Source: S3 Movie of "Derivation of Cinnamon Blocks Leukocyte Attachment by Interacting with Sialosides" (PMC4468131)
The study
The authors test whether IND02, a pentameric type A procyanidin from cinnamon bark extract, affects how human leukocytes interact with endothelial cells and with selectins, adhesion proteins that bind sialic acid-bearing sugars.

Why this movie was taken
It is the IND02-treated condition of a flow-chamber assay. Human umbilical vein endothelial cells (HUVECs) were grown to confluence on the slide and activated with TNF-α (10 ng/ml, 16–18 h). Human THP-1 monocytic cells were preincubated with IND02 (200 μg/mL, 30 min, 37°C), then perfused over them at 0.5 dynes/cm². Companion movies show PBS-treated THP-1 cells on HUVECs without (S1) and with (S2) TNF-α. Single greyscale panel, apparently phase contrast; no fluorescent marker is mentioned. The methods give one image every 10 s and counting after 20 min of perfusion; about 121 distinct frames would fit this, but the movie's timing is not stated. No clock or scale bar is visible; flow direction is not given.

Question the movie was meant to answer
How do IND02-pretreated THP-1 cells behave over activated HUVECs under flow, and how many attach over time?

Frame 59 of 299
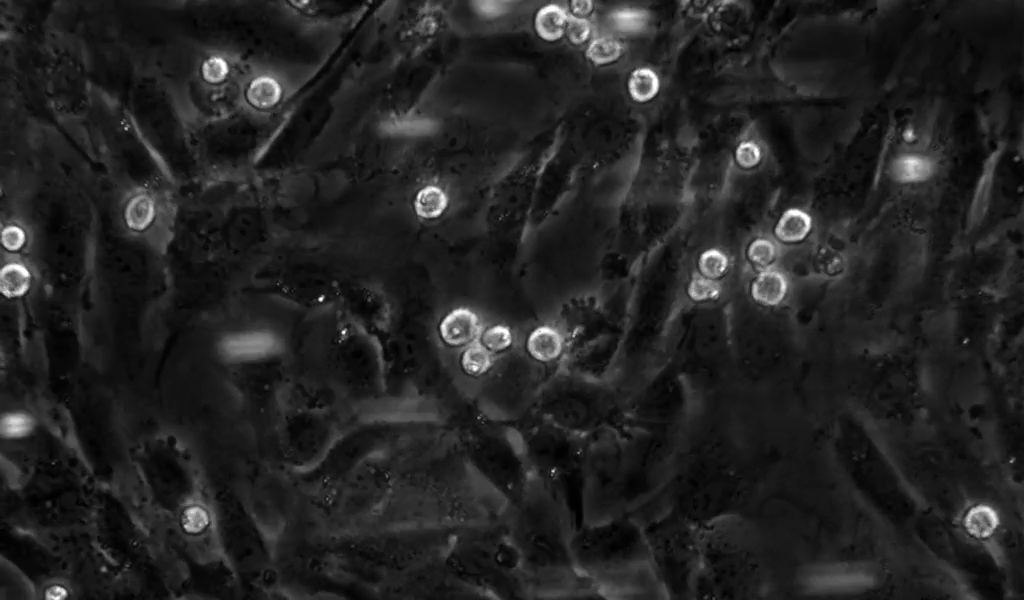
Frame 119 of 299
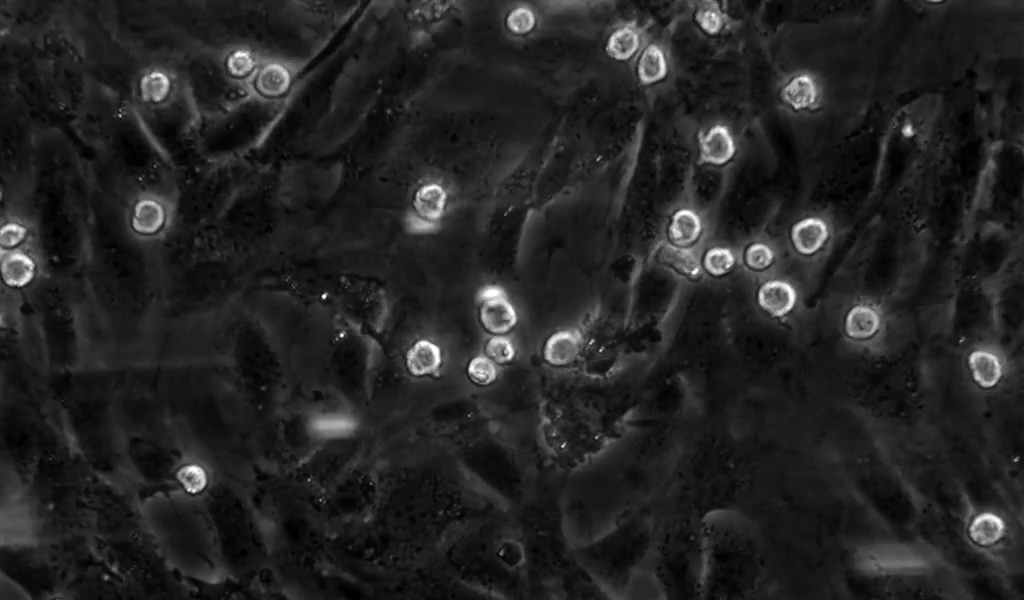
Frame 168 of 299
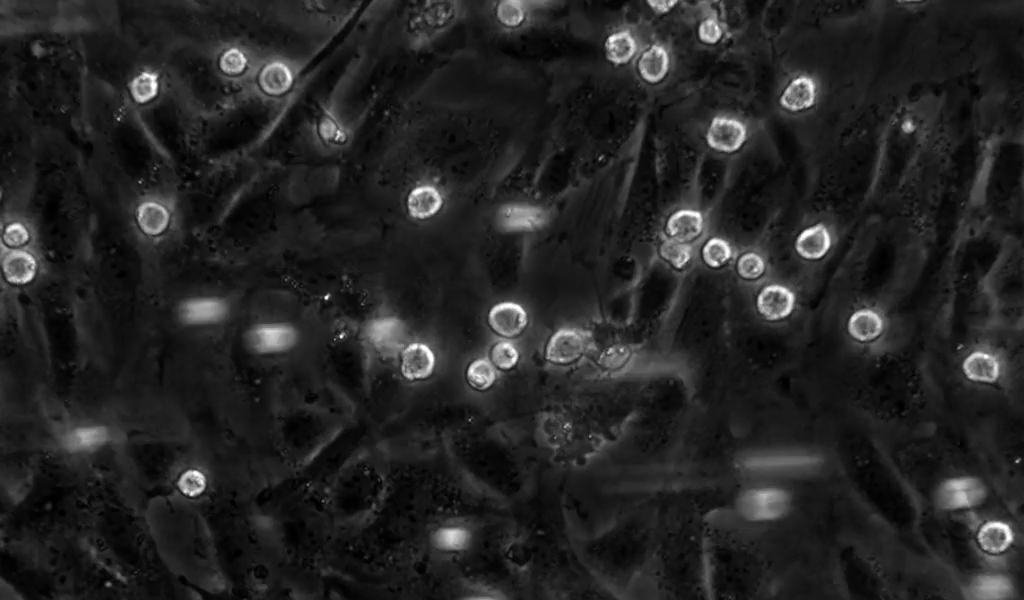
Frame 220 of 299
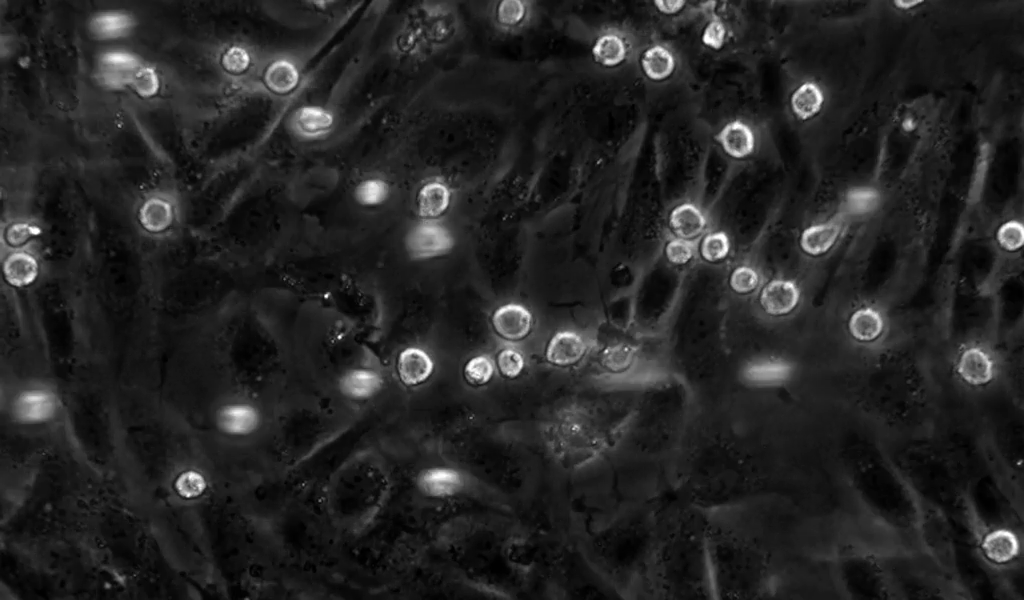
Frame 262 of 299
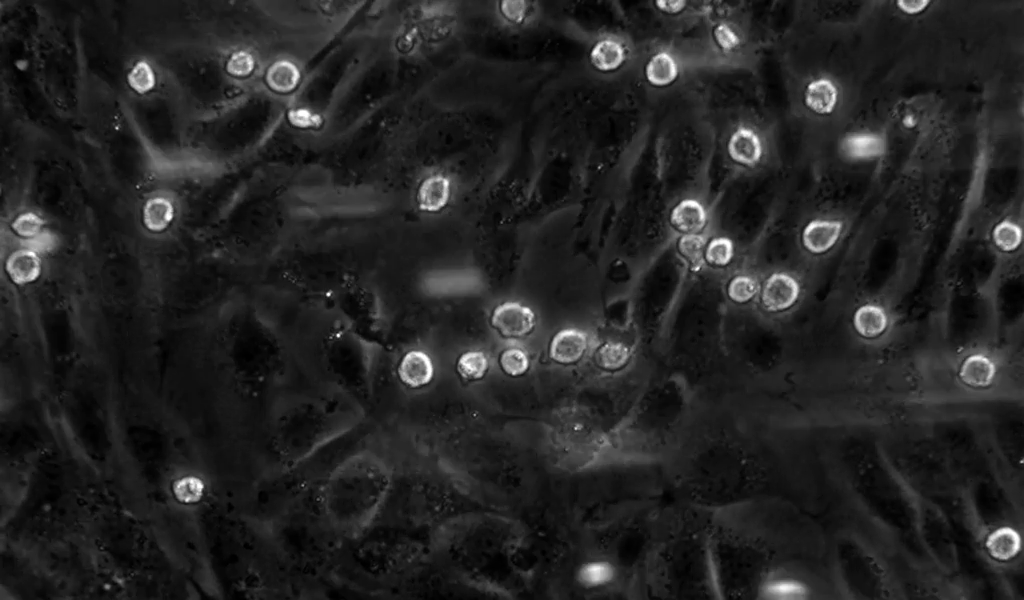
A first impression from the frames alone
Cells in later surges leave longer streaks than those in early surges. In the close-ups, many surge cells at frames 68 and 85 are only slightly elongated, whereas those at 195, 212 and 271 are often drawn out to nearly two cell widths. If exposure is constant, the later cells travel faster near the wall. Higher shear or a changed height distribution could then cause part of the recruitment plateau without any change in adhesion molecules. Alternatively, fewer passing cells are braked by brief bonds, which would be a direct readout of lost rolling. Slow blurs still occur between later surges (about 220), so confidence is moderate.

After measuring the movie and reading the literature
Later cell surges streak longer, probably pump delivery
In the cinnamon-compound movie, crowds of floating cells arrive about once a minute and all nine late crowds are more blurred than the five early ones, which most likely reflects how the pump delivered them, although no pump record exists to prove it.

The tests that would settle the cause (pump log, beads, video-rate imaging) cannot be run from these files. What follows separates what is seen from what is inferred.

Seen: unbound THP-1 cells arrive in crowds, and late crowds leave longer streaks. In the first image of each surge, median length is 28-31 px in 5 of 5 early surges and 34-63.5 px in 9 of 9 late ones. Adding the second image narrows the gap and lets lengths overlap slightly; one early image, frame 54, is already long. Height does not change, and a segmentation-free measure that responds to planted blur agrees. The change is modest, about 1.4-1.5 times more travel per exposure.

Only the crowds change. Between them, short streaks are as common late as early, 93 of 249 and 98 of 251, and background brightness is steady. That speaks against a longer exposure or a lasting loss of braking, although a short streak does not prove a bond.

The crowds keep a mechanical beat. All nine late peaks fall on one position of a six-image cycle, 60 s by the stated interval; three of four early peaks share another position and the fourth is one image off. Between images 46 and 66 the rhythm is lost and then returns at a new phase. Streaks lengthen across this break, and surges shorten from two or more images to about one.

Controls help only partly. In S1, without TNF or IND02, crowded images have longer streaks than sparse ones (+6 px, 2.1 to 13.5), clear late but not early; S2 shows no difference. Neither shows an early-to-late rise, but their ranges are too wide to exclude one, and neither has strong surges.

Inferred: the Methods name an ibidi air-pressure pump and perfusion loop. Reservoir switching would release settled cells as boluses, and a disturbance or reset near images 46-66 would change their speed or the moment photographed. This is my preferred cause at about 75%; the paper states constant flow. Slightly lower vertical sharpness means late cells may also ride higher.

Faster surges probably did not start the recruitment plateau: a crude settled area has levelled by image 42-50, before they begin. A fall in newly bright pixels near image 55 leaves an effect of uneven delivery possible.

The paper plots final adherent counts only. Uneven delivery by settling is known (PMC12000163). The useful residue is a caution for this movie: count passing cells before comparing attachment curves.

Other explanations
Probabilities overlap where causes can co-occur.
1) Cells ride higher above the wall in late surges (about 40% as a contributor, compatible with pump delivery). For: slightly lower vertical sharpness; short streaks fall to 11 of 113. Against: rise persists within each sharpness third, though marginally in the sharpest.
2) Lost adhesive braking (about 8%). For: short streaks disappear from late crowds; S2, an adhesive untreated condition, does not show longer streaks in crowds. Against: between surges, short streaks stay 98 of 251 and 93 of 249; crowding lengthens streaks in barely adhesive S1; the change coincides with the broken rhythm. A short streak is not proof of a bond, so braking itself was never measured.
3) Changed exposure (about 3%). Background 25th percentile stays 20.6-22.9 grey levels and between-surge streaks are unchanged.
4) Overlap or detection bias (about 3%). Early crowds are denser, so merging should lengthen early streaks; the segmentation-free measure agrees, but many overlapping cells were skipped.
5) The speed change caused the recruitment plateau (about 8%). Settled bright area is 60 at image 42 and 61 at image 50, then 58-64 to the end, before the fast surges from image 67. Against my reading: the count is crude, includes endothelium and floating cells, and newly bright pixels fall only near image 55, at the rhythm break, so a link between delivery and recruitment is not excluded.

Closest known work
Nearest: PMC12000163 (opened), a model and test of particles settling in a horizontal syringe. Same: settling in a reservoir makes delivered cell number uneven. Differs: no reservoir switching, repeated boluses, streaks or adhesion.
PMC12466968 (opened): ibidi pump protocol for endothelial shear. Same equipment family; passages read give no boluses or cell speeds.
PMC13603167 (opened): says some unidirectional gravity-driven designs suffer periodic flow interruption. Differs: pumpless, no monocytes in the passages read.
PMC9994697 and PMC11314744 (abstract openings only): stirring devices against cell sedimentation.
Left as new: only the description, in this one movie, that one-minute surges lose phase and return with longer streaks. Seven searches found no report of it; that is a limited search.

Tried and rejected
- Raw length as speed: calibration reduces the change to about 1.4-1.5 times.
- Brightness as a focus measure: planted 40 px blur alone dims cells from 215 to 118 grey levels, so vertical sharpness was used. Among the brightest streaks (>200) the difference is not significant (23-32 early, 4 late).
- General trend over time: sparse images are flat.
- Arrest rate: newly bright pixels fall from about 6,300-8,900 to 1,200-2,000 per image, but losses also fall (up to 6,600 to about 1,200) and drift or surges inflate both.
- Rhythm in controls: autocorrelation at 6 and 12 images is 0.63 and 0.59 in S3, 0.18 and 0.23 in S1, 0.09 and 0.02 in S2.
- My earlier early group left out the surge at frames 52-57; including it keeps the result.

